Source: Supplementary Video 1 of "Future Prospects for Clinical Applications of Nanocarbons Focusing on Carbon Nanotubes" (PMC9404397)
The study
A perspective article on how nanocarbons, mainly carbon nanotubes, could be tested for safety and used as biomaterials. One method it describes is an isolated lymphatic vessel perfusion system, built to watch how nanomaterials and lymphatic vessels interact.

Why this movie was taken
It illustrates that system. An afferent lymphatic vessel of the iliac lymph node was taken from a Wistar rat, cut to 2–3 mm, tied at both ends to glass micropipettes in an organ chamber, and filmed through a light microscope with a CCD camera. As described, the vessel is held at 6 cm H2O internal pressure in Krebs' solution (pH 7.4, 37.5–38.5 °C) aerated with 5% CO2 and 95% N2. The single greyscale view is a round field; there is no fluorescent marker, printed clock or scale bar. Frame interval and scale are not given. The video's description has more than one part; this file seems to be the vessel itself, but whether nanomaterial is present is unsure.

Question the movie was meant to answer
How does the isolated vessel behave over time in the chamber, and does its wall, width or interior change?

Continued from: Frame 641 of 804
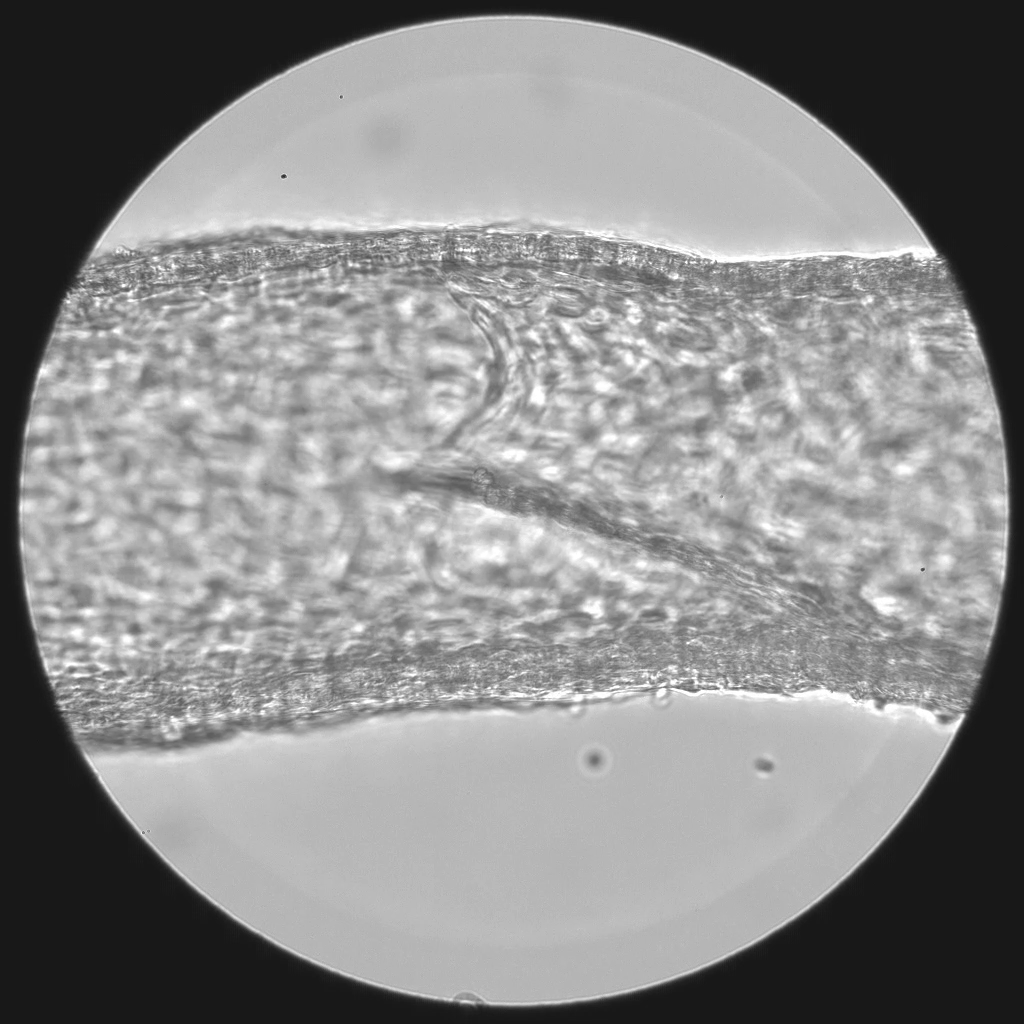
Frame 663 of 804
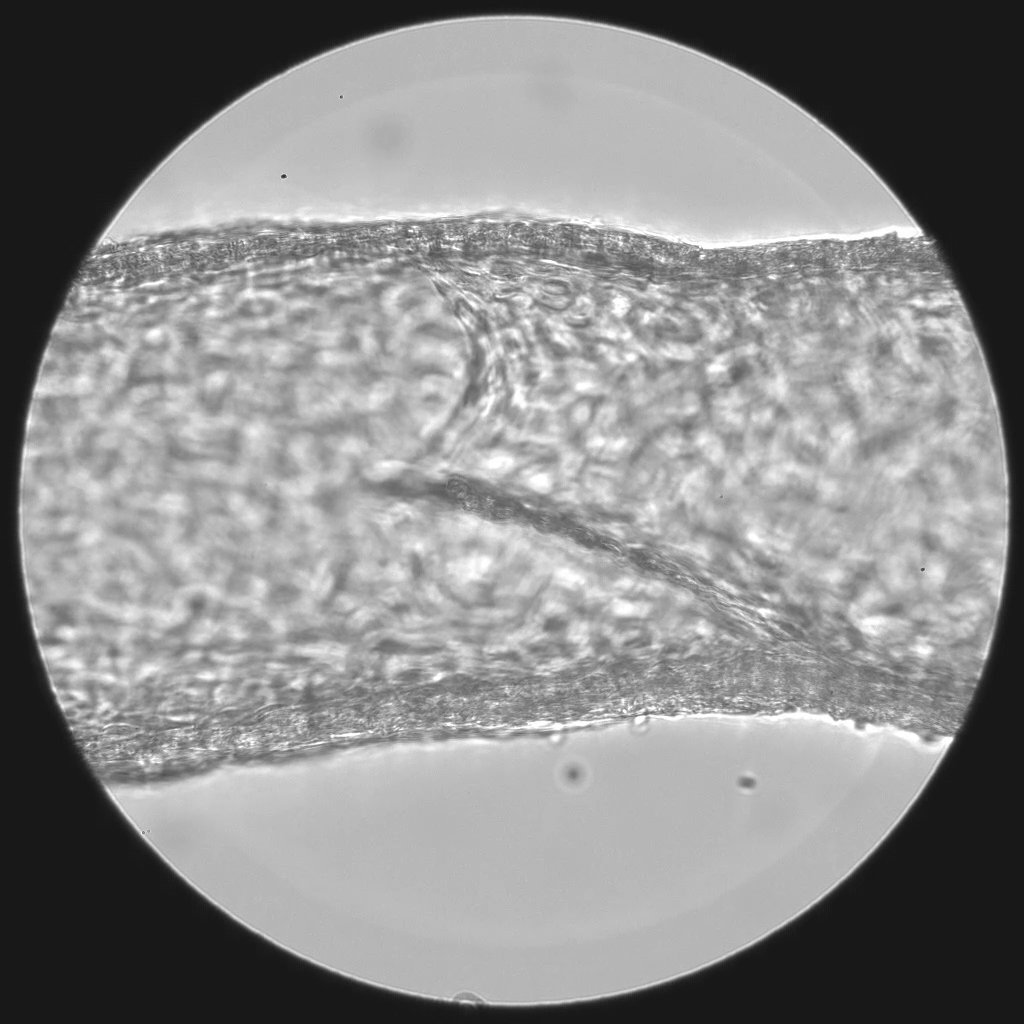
The lymphatic muscle is in late relaxation after its second beat, and the vessel around the valve refills by about 9%, to roughly a tenth short of full distension. The wall spreads steadily but more slowly per frame than over the previous interval, probably because most crossbridges have detached and stretched collagen and elastin now carry more of the load. The segment beyond the leaflet's base widens by nearly as much, so its late release has again become a parallel recovery. The first beat recovered by the same amount about 340 frames earlier, so relaxation repeats as faithfully as contraction.

The lower wall moves more than twice as far outward as the upper, continuing the lopsided filling. The lower leaflet's round body shifts downstream only slightly farther than beads on the adjacent wall, so carriage by the wall now explains most of the valve's motion. The upper leaflet's fold lengthens as its attachments separate, but still bows upstream without a clear gap, so flow through the valve remains unproven.

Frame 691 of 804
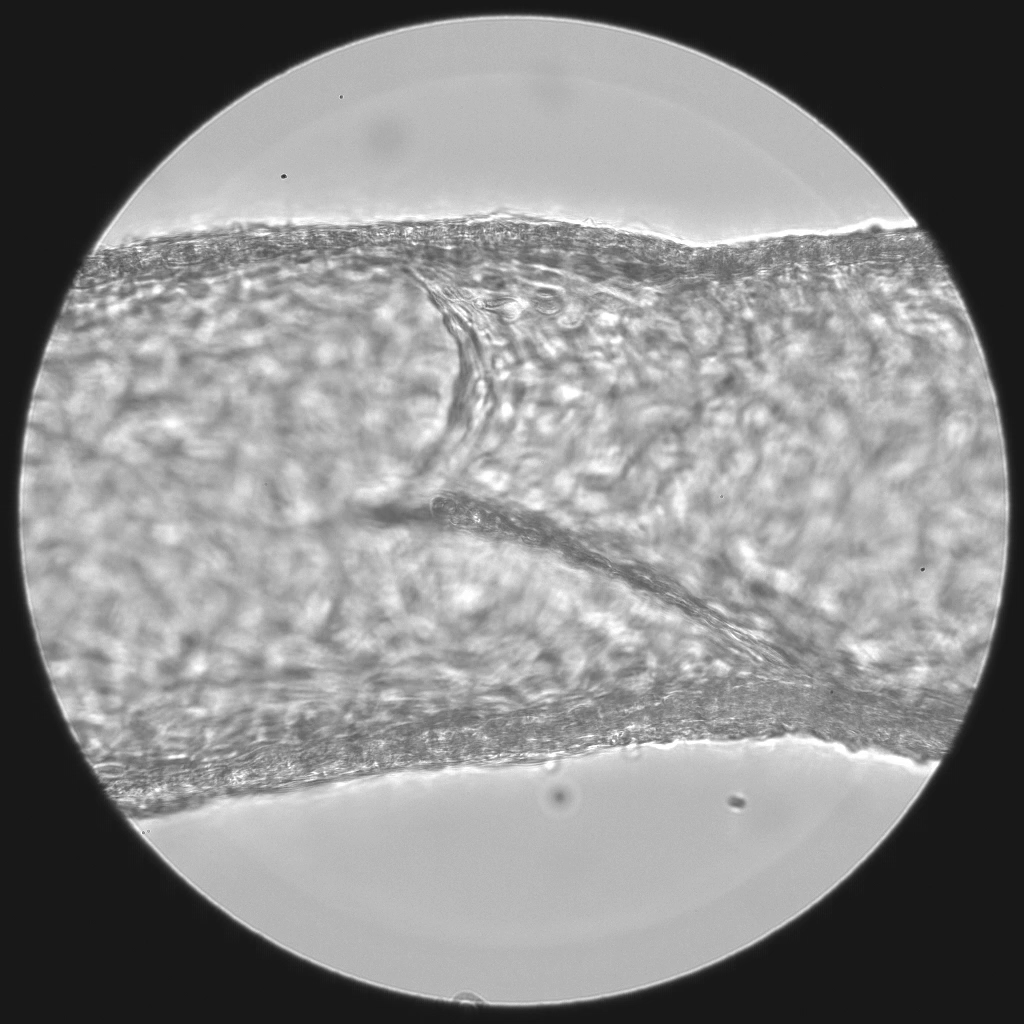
The lymphatic muscle has lost most of its active force, and the vessel keeps refilling at roughly half the previous rate per frame. It gains about 5–6% around the valve and ends within several percent of full distension. Stretched collagen and elastin probably now nearly balance the internal pressure, though the outward creep shows that refilling is unfinished. The segment beyond the leaflet's base widens about equally, so the two lymphangions recover together, as they did about 340 frames earlier.

Nearly all the displacement is at the lower wall, repeating the lopsided bowing. The lower leaflet's blurred tip sinks about as far as this wall, but its round body sinks only half as far, so the leaflet arches again. The round body and upper leaflet also shift downstream roughly twice as far as the wall beads, which suggests retensioning or easing back-pressure beyond simple carriage. The leaflets still converge without a clear gap, so valve opening remains unproven.

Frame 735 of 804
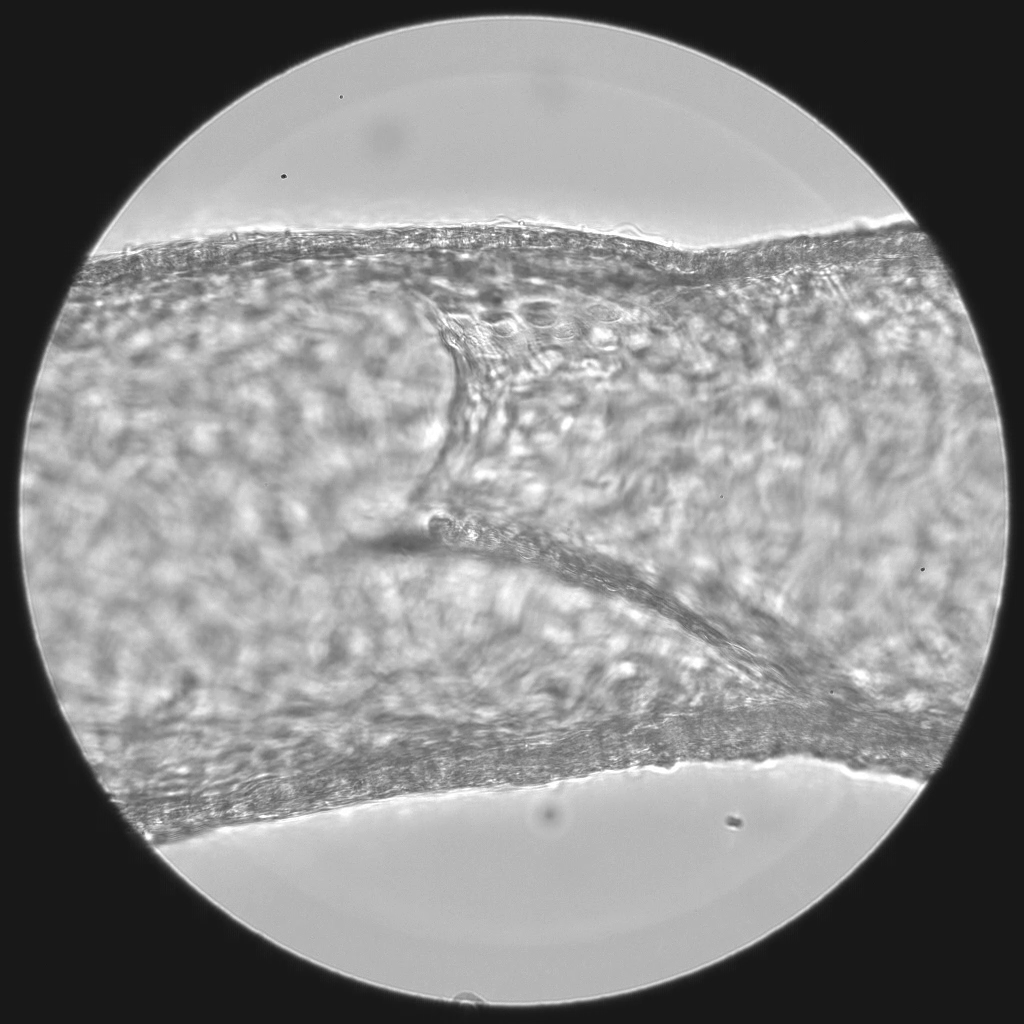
The lymphatic muscle completes its second relaxation, and the vessel settles near its full diastolic width, gaining only about 2–4%. Most of that comes early and almost stops by the end, as expected when stretched collagen and elastin, with any residual tone, balance the internal pressure. The first beat settled by a similar amount about 340 frames earlier, so both beats appear fully reversible, with no obvious loss of tone between them. The segment beyond the leaflet's base ends together with the sinus side.

The lower wall again moves outward while the upper wall drifts slightly inward, so the filled vessel is bowing or shifting as well as dilating.

The lower leaflet's round body now sinks about as far as the lower wall and its blurred tip slightly farther, while its earlier downstream shift has nearly stopped. This suggests the leaflet has largely retensioned. The upper fold lengthens but shows no clear gap. No third contraction has started; the earlier rhythm would place its onset roughly 50 frames ahead.

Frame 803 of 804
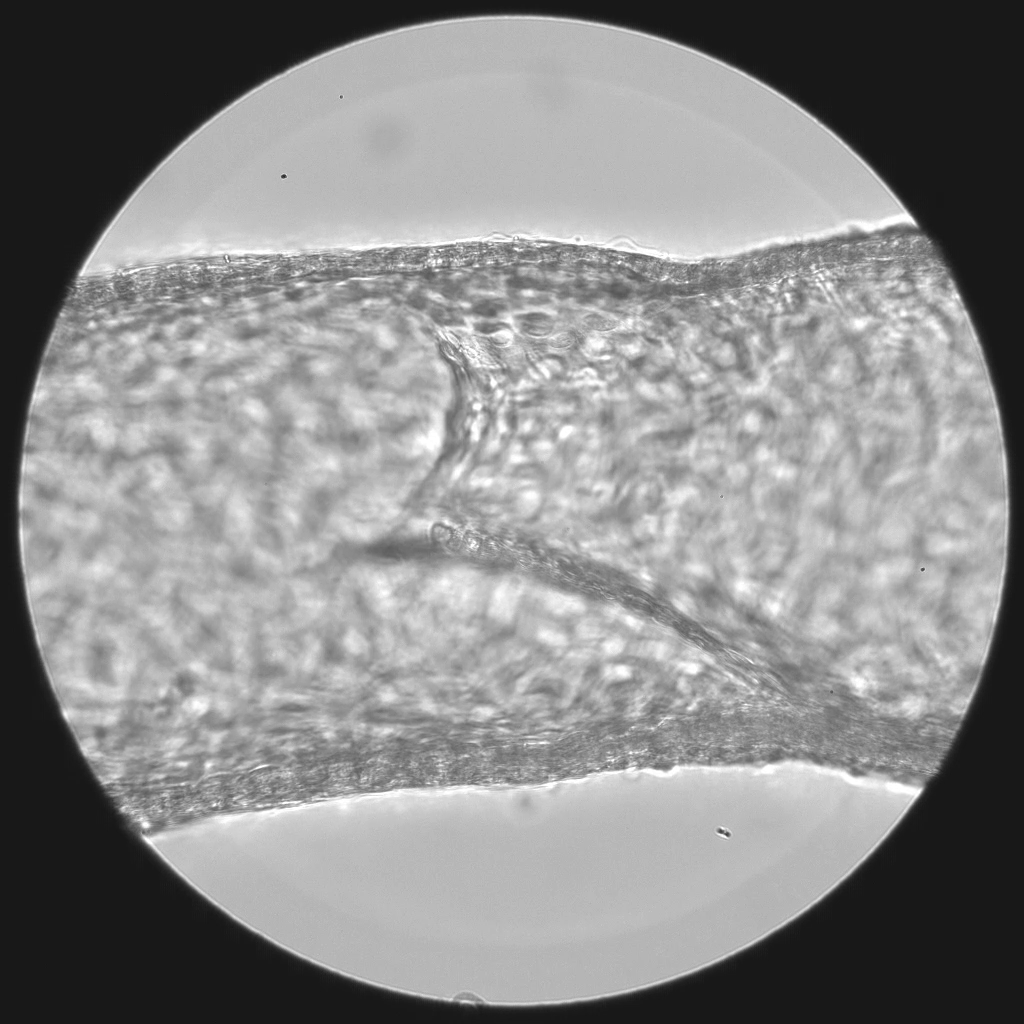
The lymphatic muscle on the sinus side pauses near full distension, then appears to start a third phasic contraction as the movie ends. At first the vessel mostly shifts, with the upper wall drifting inward while the lower still creeps outward. Late in the interval both walls move inward, leaving the sinus side about 4–5% narrower. This matches the earlier timing of roughly 340 frames, so intrinsic pacemaking is probably triggering regular calcium entry, though the beat is too early to judge its depth.

The segment beyond the leaflet's base hardly narrows, so the sinus-side lymphangion leads for a third time.

The round body on the lower leaflet sinks and, with the upper fold, shifts very slightly upstream while beads on the upper wall move slightly downstream. Early back-pressure on a closed valve could do this. Through the movie the leaflets keep a narrow cleft or overlap in projection but never show a clear opening movement, so the movie demonstrates reversible, rhythmic wall pumping, not net flow or valve opening. The lumen stays almost as clear as the bath, and no nanomaterial is identifiable.

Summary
This collecting lymphatic vessel behaves as a small self-paced pump. In such vessels, action potentials in the lymphatic muscle admit calcium, myosin shortens the wall, and internal pressure refills the vessel when calcium falls. Here the vessel is refilling at frame 1 and pauses near full distension. It begins to contract at about frames 100–125 and narrows by roughly a third around the valve, is narrowest near frame 240, and is relaxing by frame 271. It is almost fully refilled by frame 391. A second beat of the same depth is under way by frame 479, starts to relax by frame 613 and settles by frame 735. A probable third beat is starting at frame 803, so the period is 340 frames; real time is unknown.

The sinus-side lymphangion leads, and the segment beyond the leaflet's base contracts and relaxes about 15–20 frames later, about a twentieth of the cycle. The valve leaflets shift upstream and crowd during contraction. Near peak narrowing a strand of the lower leaflet comes up against the upper fold, and it leaves again as the vessel refills. No clear opening movement is seen.

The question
The movie answers this partly. It clearly shows that the isolated wall changes width rhythmically and reversibly: compare the distended vessel at frames 1 and 391 with the narrowed one at frame 271, and the repeat through frames 479–735. The wall thickens when narrow and thins when wide, and the vessel recovers nearly the same diastolic width, so no obvious damage or lasting loss of tone appears. Intrinsic pacing is the best explanation, and the authors' caption describes spontaneous contractions, although pressure was not recorded in the view. Inside, the lumen stays almost as clear as the bath, whereas in the paper's other movie it is strongly dark. This segment was therefore probably filmed without nanomaterial, as the caption's order of steps also suggests. The leaflets deform with each beat, but valve opening, net flow and any nanomaterial effect cannot be judged. Two full beats are too few to test long-term stability.

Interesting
First, the sinus-side lymphangion narrows first in both full beats and again at frame 803, and it relaxes first at frames 271 and 613. The delay builds up mainly along the valve. If forward flow runs toward the sinus, the wave travels against it. In rat mesenteric lymphatics, contraction waves are normally biased toward this retrograde direction when inflow and outflow pressures are equal [PMC12148206]. Excitation may slow across the valve, or the far segment may contract more slowly. I am fairly sure of the lag but not of its cause; calcium imaging with diameter tracking on both sides, with and without gap-junction blockers, could test it.

Second, the lower leaflet's round body and the upper fold shift upstream during contraction, at times nearly twice as far as wall landmarks, and the round body touches or overlaps the fold near peak narrowing in both beats. Back-pressure closing the valve or slackening leaflets could do this. Lymphatic valves are reported to be biased open at rest [PMC6650476], so a closed state here cannot be assumed; the narrow cleft between fold and lower leaflet may be an opening or a difference in depth. My confidence is moderate; pressure recordings on both sides of the valve and tracer beads would separate them.

Third, the lower wall does most of the moving during late refilling (frames 349–391, 691–735). Uneven mounting or bowing is likely, but locally different wall stiffness is possible. My confidence is low; rotating the vessel or imaging cross-sections would help.

